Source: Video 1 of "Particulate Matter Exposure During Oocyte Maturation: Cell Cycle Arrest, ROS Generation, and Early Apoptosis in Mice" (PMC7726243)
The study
The authors culture oocytes from 6–8-week-old CD-1 mice with or without PM10, an air-pollution dust, and examine meiotic maturation in vitro.

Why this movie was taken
It belongs to a pair following cyclin B1, a subunit of maturation-promoting factor, in a control and a PM10-treated (5 mg/mL) oocyte. By file order and legend this is the untreated control; no treatment label is visible in the two frames checked, so this is not certain. The oocyte was injected with cyclin B1-GFP mRNA (green, cyclin B1 level) and H2B-mCherry mRNA (red, chromatin), held in milrinone for 3 h, then washed. One legend line calls green tubulin, apparently an error. Left: GFP + mCherry; right: the same merged with DIC (gray). Frames are 5 min apart, 0–12 h after meiotic resumption (printed clock). Legend scale bar 20 µm.

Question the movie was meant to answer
How do cyclin B1-GFP signal and the chromatin behave over time during oocyte maturation?

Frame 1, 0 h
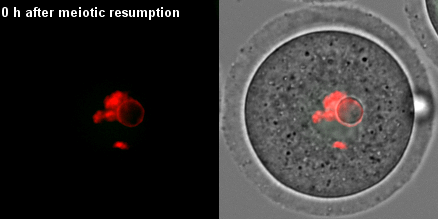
A fully grown mouse oocyte, enclosed in its zona pellucida, is at the start of meiotic resumption after prophase I arrest. Milrinone maintains this arrest by blocking PDE3A, keeping cAMP high and CDK1 restrained. After washout, CDK1 bound to cyclin B1 normally drives nuclear envelope breakdown, chromosome condensation and spindle assembly. Cyclin B1 then accumulates until APC/C marks it for destruction, permitting anaphase I and polar body extrusion. The injected GFP fusion tests that rise and fall, reporting the balance of translation and degradation rather than CDK1 activity itself, while H2B-mCherry shows what the chromosomes do.

At 0 h the oocyte still has its prophase nucleus, the germinal vesicle: a smooth, granule-free area ends against the granular cytoplasm, so the envelope is probably intact. H2B rims the round nucleolus, the surrounded-nucleolus state that in other work marks competent oocytes. Adjoining clumps, and one piece lying apart at the nuclear edge, suggest condensing bivalents not yet gathered together. Cyclin B1-GFP is barely detectable, a faint haze strongest over the nucleus. That could reflect the nuclear entry of cyclin B1 known to precede envelope breakdown, or simply the oocyte's greater thickness at its centre. No polar body is evident.

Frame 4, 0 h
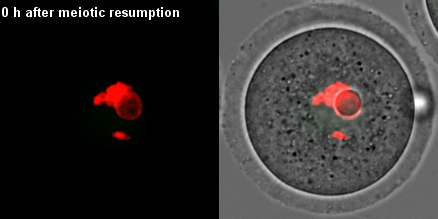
The oocyte is still in the earliest phase of meiotic resumption, with its chromatin probably condensing and regrouping but its nucleus not yet taken apart. Over about 15 min (from the 5-min sampling; the rounded clock still reads 0 h), the separate H2B clumps beside the nucleolus draw into a brighter, more continuous mass. Known CDK1-driven condensation could do this, though H2B-mCherry is still being translated and the nucleolus has shifted in focus, so some of the gain, and the fuller signal across the nucleolus, may be optical or expression-related. The outlying chromatin piece changes shape but does not steadily approach the rest, so the bivalents are not yet gathered around a spindle.

The nucleolus remains round and undiminished, and the smooth nucleoplasm still ends against granular cytoplasm, with the outlying chromatin at its border. Both normally disappear around envelope breakdown, so the nucleus is probably still intact. The faint cyclin B1-GFP haze stays strongest over the nucleus with hardly any increase, so substantial accumulation has not begun.

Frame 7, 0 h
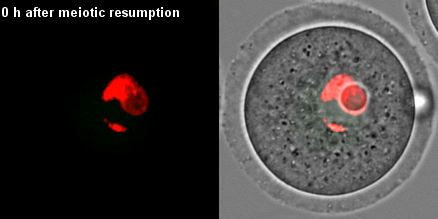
The chromatin is still reorganising within prophase nuclear architecture, with no sign yet of spindle-driven gathering. Over about 15 min, the arm of H2B-labelled chromatin projecting from the main mass shortens, mostly in the last 5–10 min, leaving a blunter mass against the nucleolus. Continuing condensation probably contributes, although chromatin rotating or moving through the focal plane could look similar.

The outlying piece becomes a curved streak with a small neighbouring clump, following the border between the smooth nucleoplasm and the granular cytoplasm. That position and shape support attachment to the inner face of the nuclear envelope. This piece and the nucleolus drift the same way while staying about equally far apart, as if the nuclear contents were moving together; actin-driven agitation is known to jostle the mouse oocyte nucleus.

The nucleolus persists with its chromatin rim and the nucleus keeps its outline, so disassembly has not visibly begun. Cyclin B1-GFP remains a faint haze, perhaps less confined to the nuclear area now, but too weak to show accumulation.

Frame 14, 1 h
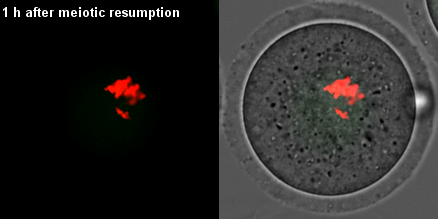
The oocyte's nucleus breaks down in this interval, committing the cell to meiosis I. The nucleolus shrinks and fades, then disappears within about 10 min, and the smooth, granule-free nuclear area collapses and fills with granular cytoplasm over the same steps. Until then the outlying chromatin had lain along the edge of that area, as expected if it was attached to the envelope. CDK1 is known to drive lamina and nucleolar disassembly, so its activity has probably crossed threshold although cyclin B1-GFP is still very dim.

Once the nucleus is lost, the outlying chromatin lies much nearer the main mass, as expected if its tether was released, though early microtubules or actin could also pull it in. The H2B mass then shrinks into a knobbly cluster, probably individual bivalents condensing and separating.

Cyclin B1-GFP now forms a faint, wider haze in the central cytoplasm, consistent with mixing after breakdown plus slight new synthesis. Breakdown this late, roughly 40–50 min in, suggests the clock starts at milrinone washout rather than at envelope breakdown.

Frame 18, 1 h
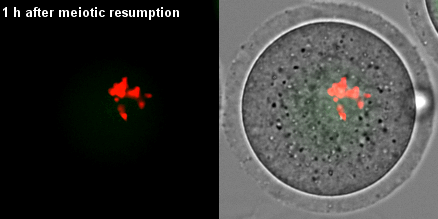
The oocyte is resolving its condensed chromatin into individual bivalents, an early prometaphase I step, but is not yet aligning them. Over about 20 min, the knobbly H2B mass opens into compact bodies: gaps form within its thinner side, a small knob and an outer piece separate, and in the last 5–10 min a pointed projection draws back into the larger cluster. Continued CDK1- and condensin-dependent compaction probably drives this. Far fewer than the expected 20 bivalents are distinct, so many still overlap.

The outlying piece becomes two-lobed but comes no closer, which weakens the earlier idea of a sustained pull inward. The bodies now lie in a loose arc around a chromatin-poor space. In other work, bivalents spread over the surface of a forming microtubule ball; that may be starting here, but microtubules are unlabelled.

Cyclin B1-GFP rises by roughly half in the central cytoplasm, at every step though from a very low level. Translation therefore already outpaces degradation, and accumulation has begun.

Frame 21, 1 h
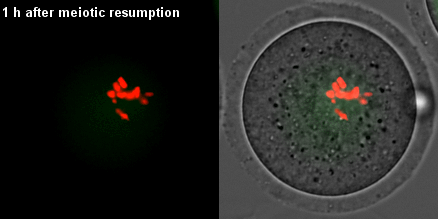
The oocyte's bivalents are now individualising clearly, moving further into prometaphase I but without aligning. Over about 15 min the thick part of the H2B cluster comes apart stepwise: the outermost projection first separates as a short, smooth-edged rod, then a second rod beside it and a rounder body at the cluster's end become distinct, leaving a thinner knobbly bar. Continued condensation probably sharpens them, while forces from growing microtubules may push them apart, though rotation through the focal plane could add to the effect.

The outlying two-lobed piece becomes a straighter, more continuous rod, perhaps a single bivalent turning into focus, and still does not approach the others. The arc therefore keeps its chromatin-poor interior, as a microtubule ball would require but does not prove.

Cyclin B1-GFP rises gradually across the central cytoplasm, most noticeably in and beside that interior. This strengthens the case for net accumulation; local enrichment could reflect spindle binding, known elsewhere, or simply organelle-poor cytoplasm.

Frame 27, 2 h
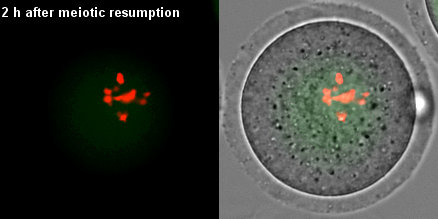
The oocyte's bivalents keep spreading apart in prometaphase I, still without forming a plate, while cyclin B1 accumulates more clearly. Over about 30 min, the outermost rod moves away from the main group and turns, mostly in the first 10–15 min, then holds its place. Its former neighbour rotates toward the round body at the cluster's end, and the central bar narrows and parts from that body. Different bivalents moving in different directions argues against simple rotation of the whole group and fits pushing or sliding by growing microtubules, probably before stable end-on kinetochore attachments, which come late in mouse oocytes. The outlying rod quickly shortens to a compact body with a blurred tail, as if tipping through focus, without approaching the others.

Cyclin B1-GFP rises steadily, so synthesis is outpacing degradation. Its haze is broad and centred on the oocyte rather than the chromosomes, which weakens the earlier suggestion of spindle enrichment; the oocyte's greater central thickness may contribute to this pattern.

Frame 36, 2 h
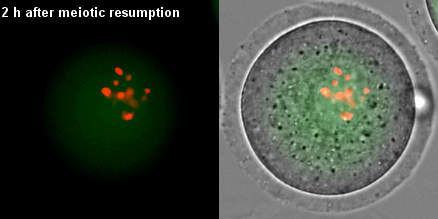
The oocyte remains in prometaphase I, resolving more bivalents while cyclin B1 accumulates, still without a plate. Over roughly 40 min, the central H2B bar breaks up: a knob separates early and rounds off, while the rest blurs as chromosomes probably leave the focal plane. The paired bodies at one end of the group merge into a single compact one about halfway through, consistent with end-on rotation or overlap. Later, the outermost rod lengthens and parts into two bodies, one dimmer. This is probably two overlapping bivalents separating, or another entering focus, rather than homologues dividing, because anaphase normally requires cyclin B1 destruction and here its signal is rising.

The outlying body stays apart, so the chromosomes remain scattered in depth, as on a microtubule ball, but not congressed. Cyclin B1-GFP brightens steadily and its visible haze widens toward the cortex, so synthesis clearly exceeds APC/C-driven loss. A smoother, slightly brighter area beside the chromosomes may be an organelle-poor spindle zone, though spindle binding remains unproven.

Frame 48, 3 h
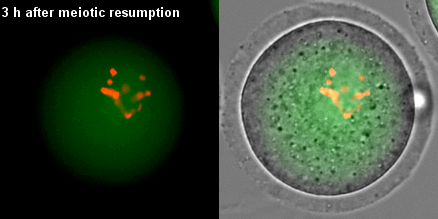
The oocyte's bivalents are taking up a more open ring- or shell-like arrangement, still in prometaphase I and without a plate. Over about an hour, one body moves steadily away from the neighbouring outermost rod. The hazy central chromatin thins and leaves the interior mostly empty, apart from one defocused body, while chromatin lines up along either side. This fits bivalents being pushed outward along a growing microtubule ball, and resembles the "prometaphase belt" described in other mouse oocytes, although spindle labelling would be needed to confirm it.

Two bodies on one side merge into a bar, which in the last 10 min extends a thin arm toward the outlying body. That body has barely moved, so the group has probably spread to meet it, though overlap in depth could create the link.

Cyclin B1-GFP brightens progressively and its visible haze extends closer to the cortex. Synthesis therefore still outpaces destruction, with no sign of the APC/C-driven fall expected at anaphase.

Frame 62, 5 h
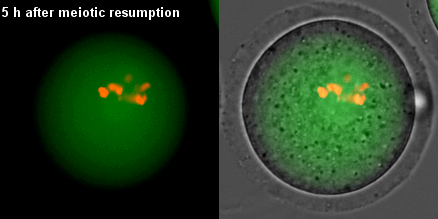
The oocyte begins congression: its scattered bivalents draw in from two opposite sides towards a common band, shifting from the open prometaphase arrangement towards a metaphase I plate. Over a little more than an hour, the two outer bodies on one side move inward and merge with the neighbouring bar, while the V-shaped chromatin on the opposite side shortens and its tip disappears. Most of this happens in the first half. Another outlying body probably joins later, leaving one defocused body apart.

Convergence from both sides fits the microtubule ball becoming bipolar and carrying bivalents to its equator, with the spindle axis probably lying across the band. Tilting of the whole group could contribute, but would not easily explain the bodies joining one after another. The band remains gapped and uneven, so alignment is incomplete.

Cyclin B1-GFP keeps rising and now reaches a faint, smooth peak beside the band. That could be the spindle region, but it remains unproven. Accumulation continues, so net APC/C-driven loss has not begun.

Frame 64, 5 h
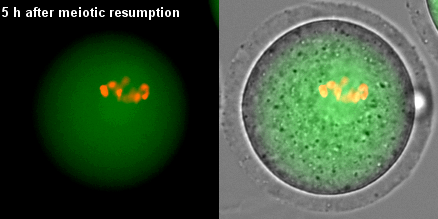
The oocyte continues congression over about 10 min, with its bivalents drawing into a tighter but still zigzag band, so it has not reached a metaphase I plate. At one end, the oblique outer body swings toward its neighbour within the first 5 min, and the two then form a curved, partly hollow group. That could be one ring-shaped bivalent or simply overlapping chromosomes. In the middle, the short bar resolves into a round knob and a separate rod, while the opposite end body turns more upright across the band. The defocused body shifts slightly closer and seems to link to the band, though depth overlap could do this too.

Such individual turning fits bivalents reorienting on a bipolarising spindle as kinetochores gain, lose and correct attachments. Smooth, granule-poor cytoplasm now flanks the band on both sides, supporting a spindle axis across it, but microtubules remain unlabelled.

Cyclin B1-GFP rises slightly at most; the brighter merged view partly reflects transmitted light. No destruction is evident.

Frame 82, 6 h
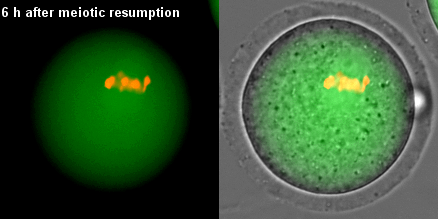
The oocyte tightens its bivalents into a nearly complete but still uneven metaphase I plate over about 90 min. The curved end group splits into several small bodies, favouring overlapping chromosomes over a single ring-shaped bivalent. Its outermost knob strays beyond the band, then returns within about 30 min. A thin dumbbell next spans that end and shortens into the band; it may be a bivalent stretched between opposite poles during biorientation, or two chromosomes in line. The rest compacts gradually, and the defocused body no longer stands apart, though a small projection persists.

The whole band also shifts a few micrometres toward the nearest cortex, roughly along the presumed spindle axis. This could be the start of actin-driven spindle migration, though the shift is small and appears to stall near the end.

Cyclin B1-GFP rises by nearly a quarter. A weak excess, around 4% above the smooth cytoplasmic gradient, lies on both sides of the band and moves with it. Central thickness alone would not produce that, so cyclin B1 is probably slightly enriched in the spindle zone, though exclusion of organelles there could look the same. Without a fall, there is no sign that APC/C-driven destruction has overtaken synthesis.

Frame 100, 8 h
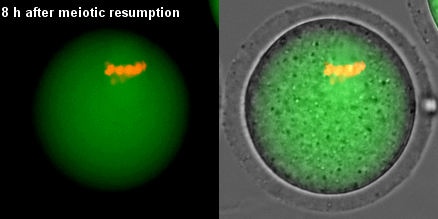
The oocyte carries its whole metaphase I chromosome band toward the nearest cortex while continuing to tighten it. After about 15 min of little movement, the H2B band advances fairly steadily for over an hour, roughly 6 µm along the presumed spindle axis, while the oocyte outline stays put. The earlier stall was therefore a pause, and the case for spindle migration is much stronger. In other mouse oocytes, actin and myosin drive this, positioning the spindle off-centre for an unequal division; actin is not labelled here.

The bivalents close most gaps and form a shorter, denser row. The end body nearest the loose chromatin stretches across the band midway, then compacts, probably while being bioriented. Faint chromatin fades on the cortical side and later appears on the inner side, suggesting plate tilt or a few imperfectly aligned bivalents.

Cyclin B1-GFP reaches its peak here: it rises only 7–8% more, levels off between about 7.6 and 7.9 h, then slips by about 4% over the last 20 min, at every step, while the neighbouring oocyte's signal holds. Degradation has probably just overtaken synthesis, about an hour ahead of any chromosome separation. With no separation or polar body, the oocyte remains before anaphase I.

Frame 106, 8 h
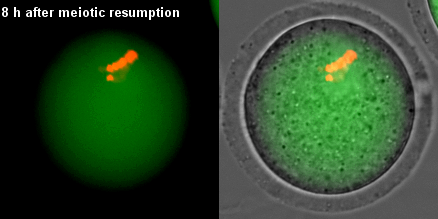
The oocyte is now clearly destroying cyclin B1. Cyclin B1-GFP dims by about 16% over 30 min, faster in the second half, and its visible haze retreats from the cortex. H2B stays bright and the neighbouring oocyte keeps its GFP signal, which argues against loss of focus or bleaching. The likely cause is APC/C-Cdc20, acting as the spindle checkpoint weakens. In other mouse oocytes cyclin B1 destruction starts well before anaphase I, even before all chromosomes are aligned, and first removes an excess not bound to CDK1 (PMC6416240), so CDK1 activity may still be high.

The chromosome band meanwhile pivots by roughly 30°: one end swings several micrometres closer to the cortex, while the other barely advances. The spindle is probably turning as well as migrating, perhaps under uneven actin-based forces. At the lagging end, a body separates early and stays detached, and defocused chromatin persists on the inner side. This could be a poorly aligned bivalent, or a tilted plate seen partly as a ring. Homologues have not visibly separated, so the oocyte remains before anaphase I.

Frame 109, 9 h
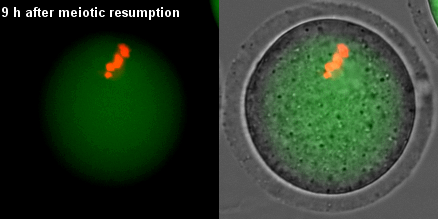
The oocyte is destroying cyclin B1 faster, moving toward anaphase I. Cyclin B1-GFP dims at every step over about 15 min, across the whole cytoplasm, and its haze shrinks further from the cortex. H2B stays strong, and the visible sliver of a neighbouring oocyte keeps its GFP signal, making bleaching or fading illumination unlikely. APC/C-Cdc20 is probably tagging cyclin B1 for the proteasome faster than translation replaces it, lowering CDK1 activity.

The chromosome band pivots steadily by another 25° or so, its leading end approaching the cortex. If the spindle axis still lies across the band, it now runs obliquely to the nearest cortex, not straight toward it; a plate tilted in depth could exaggerate this. The detached body draws back against the lagging end, consistent with late alignment, while defocused chromatin persists. The leading body finally lengthens, perhaps from bivalent stretching or rotation. No two separating chromosome sets are visible, so anaphase I has not demonstrably begun.

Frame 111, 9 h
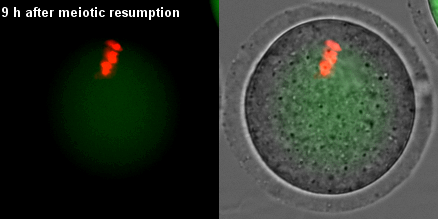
The oocyte is in steep cyclin B1 destruction, probably nearing anaphase I. Over about 10 min, cyclin B1-GFP falls to roughly half its level, dimming at both steps while its visible haze retreats toward the centre. H2B and the neighbouring oocyte stay bright, so APC/C-driven proteolysis remains the best explanation, with separase and CDK1 inhibition presumably lifting as cyclin B1 and securin are lost; neither is measured directly.

The band pivots another 10–15°, its leading end sweeping several micrometres sideways along the cortex while the lagging end hardly moves. The presumed spindle axis therefore now lies nearly parallel to the nearest cortex. A smooth, faintly streaked zone on one side of the band supports that axis, but microtubules remain unlabelled.

The leading body turns and lengthens across the band, and the previously separate end body merges into its neighbour. This could be bivalents stretched by poleward pulling, or rotation in depth. The chromosomes still form one connected group, so homologue separation is not yet shown.

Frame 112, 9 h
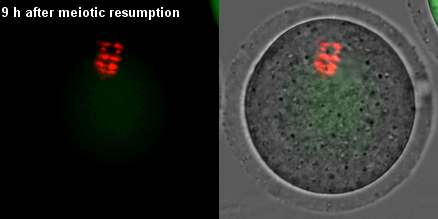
The oocyte enters anaphase I: within one sampling step, about 5 min, its bivalents divide into two roughly parallel rows of homologous chromosomes, several micrometres apart. Cyclin B1-GFP drops again to a faint central haze while the neighbouring oocyte stays bright, so APC/C-driven destruction has run nearly to completion. Separase, presumably freed as securin and cyclin B1 disappear, would cleave cohesin along the chromosome arms, letting spindle microtubules pull homologues apart while centromeric cohesin holds sister chromatids together.

Separation is not yet clean. The pairs nearest the cortex have a clear gap, but several at the other end still touch or overlap, probably through trailing arms, and some defocused chromatin persists there.

The split runs across the former band, confirming the inferred spindle axis and supporting earlier stretching of bivalents. Because this axis lies nearly parallel to the nearest cortex, both rows are about equally close to it, so the spindle probably still has to turn for polar body extrusion. No furrow is visible.

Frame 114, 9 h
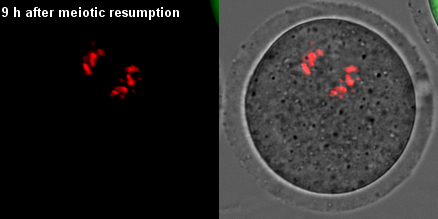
The oocyte pulls its homologues fully apart in anaphase I, and the spindle begins to turn toward an asymmetric division. Over about 10 min, the centres of the two H2B sets move from roughly 6 µm to 18 µm apart, mostly in the first 5 min. The previously touching pairs part within that time, leaving no visible bridge or lagging chromosome in this plane. Effective cohesin cleavage along the arms is therefore likely, with anaphase A and spindle elongation probably both contributing.

In the last 5 min, the separation axis tilts by about 20°, mainly because one set moves several micrometres deeper while the other stays about as far from the cortex. This supports the predicted turning, probably through actomyosin forces, although neither actin nor microtubules are labelled. The outer set will probably enter the polar body, but no furrow or protrusion is visible.

Cyclin B1-GFP falls below detection while the neighbouring oocyte stays bright, completing the visible destruction and implying low CDK1 activity.

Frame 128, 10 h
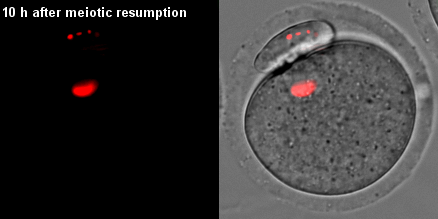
The oocyte completes its unequal division in outline, extruding a first polar body within about an hour. The two H2B sets keep moving apart, from roughly 18 to 25 µm in the first 15 min and little after that, as the outer set nears the cortex and the inner set goes deeper. Over the same 15 min their axis swings round until it points into the cortex, confirming the predicted turning. In other mouse oocytes, CDK1 inactivation triggers actin assembly that pushes the anaphase spindle into the cortex and makes it protrude (PMC6168559); actin is not labelled here.

A small rounded bulge then rises over the outer set with one piece of chromatin still at its neck, while a smaller bleb alongside appears and sinks back within about 15 min. Over the next 20 min the main bulge widens and takes in that piece, probably as an actomyosin ring constricts around the spindle midzone; a granule-poor zone lies between the sets. A continuous cleft follows and the polar body flattens beneath the zona, though final abscission cannot be seen.

The retained chromosomes close up into a smooth oval mass, a telophase-like clustering partly exaggerated by defocus, with no new metaphase II plate yet. The polar-body chromatin thins to small dots, partly through defocus.

Cyclin B1-GFP stays undetectable, so visible reaccumulation for meiosis II has not begun. The neighbour's signal has also vanished, perhaps through its own anaphase destruction, so it no longer serves as a brightness reference.

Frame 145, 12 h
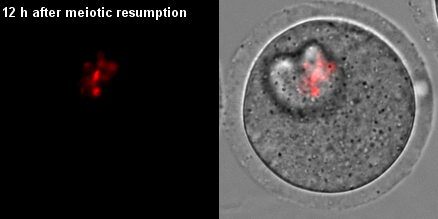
The polar body moves from the oocyte's rim to lie over it, probably because oocyte and polar body roll together inside the zona and turn the division axis toward the line of view. Over roughly 80 min the polar body shifts about 20 µm in projection while the oocyte's outline becomes rounder and a fixed feature beside the zona stays put. The polar body's cleft is thus seen obliquely, not lost. Cytoplasmic granules in the focal plane are replaced within about 30 min, much faster than before anaphase, which fits rolling but also fits streaming. The retained chromatin shifts only about 5 µm, so sliding of the polar body itself cannot be excluded. The polar body's outline also becomes two-lobed, perhaps by blebbing or deformation.

The smooth retained chromatin mass first gives way to many small bodies, then to spread, partly aligned clusters that blur. These are probably still-condensed dyads seen more face-on as a meiosis II spindle organises. Overlap with polar-body chromosomes prevents reliable counting or confirmation of a metaphase II plate; the earlier smooth mass need not have meant decondensation.

Cyclin B1-GFP stays undetectable. In other work it reaccumulates before Emi2-dependent metaphase II arrest, so the movie probably ends before visible recovery, though reporter mRNA decline could contribute.

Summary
The oocyte leaves prophase arrest when CDK1–cyclin B1 activity rises, and leaves meiosis I when APC/C destroys cyclin B1. At 0 h, its nucleus is still intact and chromatin rims the nucleolus. The nucleus breaks down about 40–50 min later, while cyclin B1-GFP is barely visible. From 1 to 3 h, bivalents individualise and spread into an open arrangement, probably on a microtubule ball, as synthesis raises cyclin B1-GFP. They begin converging around 4–5 h and form an uneven metaphase I plate by 6 h. Towards 8 h, the plate moves to the nearest cortex, probably through actin-driven spindle migration, and then pivots.

Cyclin B1-GFP peaks at about 7.6–7.9 h, then falls, slowly at first and then steeply: by about 4% at 8.3 h, 40–45% at 9.0 h, and to nothing visible soon after 9.3 h. Homologues separate at about 9.2 h. The separating sets turn towards the cortex, and one enters a polar body by about 10 h. By 12 h, retained and polar-body chromosomes overlap in view. Cyclin B1-GFP remains undetectable, and metaphase II is unconfirmed.

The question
The movie answers this clearly for meiosis I in this one oocyte, but only partly for later maturation. Cyclin B1-GFP is nearly absent at 0 h, faint at 1 h and strong by 5 h. It falls for over an hour while chromosomes are still joined, drops to a faint haze as homologues split, and is still gone at 12 h. H2B shows condensation, dispersal, congression, migration and division over the same period. The diffuse cytoplasmic signal, with at most a slight excess around the chromosomes, fits cyclin B1, not tubulin, which forms a compact spindle in the paper's tubulin movie. GFP reports added protein, not endogenous cyclin B1 or CDK1 activity. In the companion cyclin B1 movie, the oocyte's signal stays high to 12 h without visible homologue separation, which fits that one being PM10-treated and this one the control, but one oocyte of each cannot establish a PM10 effect.

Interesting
First, homologues separate with the spindle axis nearly parallel to the cortex, then swing into it within roughly 25 min. In other work most meiosis I spindles are perpendicular at anaphase onset, but some are not, and CDK1 inactivation triggers actin that drives the spindle into the cortex (PMC6168559). Anaphase here evidently did not wait for perpendicular alignment, and late forces may correct it. I am fairly confident of the turning, less so of its mechanism. Three-dimensional imaging of microtubules and actin, with acute actomyosin inhibition, would test it.

Second, cyclin B1-GFP starts falling about an hour before anaphase, while some chromatin lies off the plate. Other mouse oocytes also begin destroying cyclin B1 before alignment is complete, first losing an excess not bound to CDK1 (PMC6416240), so this need not mean a failed checkpoint. I am confident of the early fall, but plate tilt could mimic the misalignment. Kinetochore tracking with Mad2 or securin reporters would help.

Third, cyclin B1-GFP shows no visible recovery for over 2 h after anaphase, although chromosomes appear to stay condensed. Endogenous cyclin B1 or B2 might sustain CDK1, or reporter mRNA may be spent; confidence in the cause is low. A CDK1 sensor, endogenous protein measurements and a non-degradable control reporter would distinguish these.

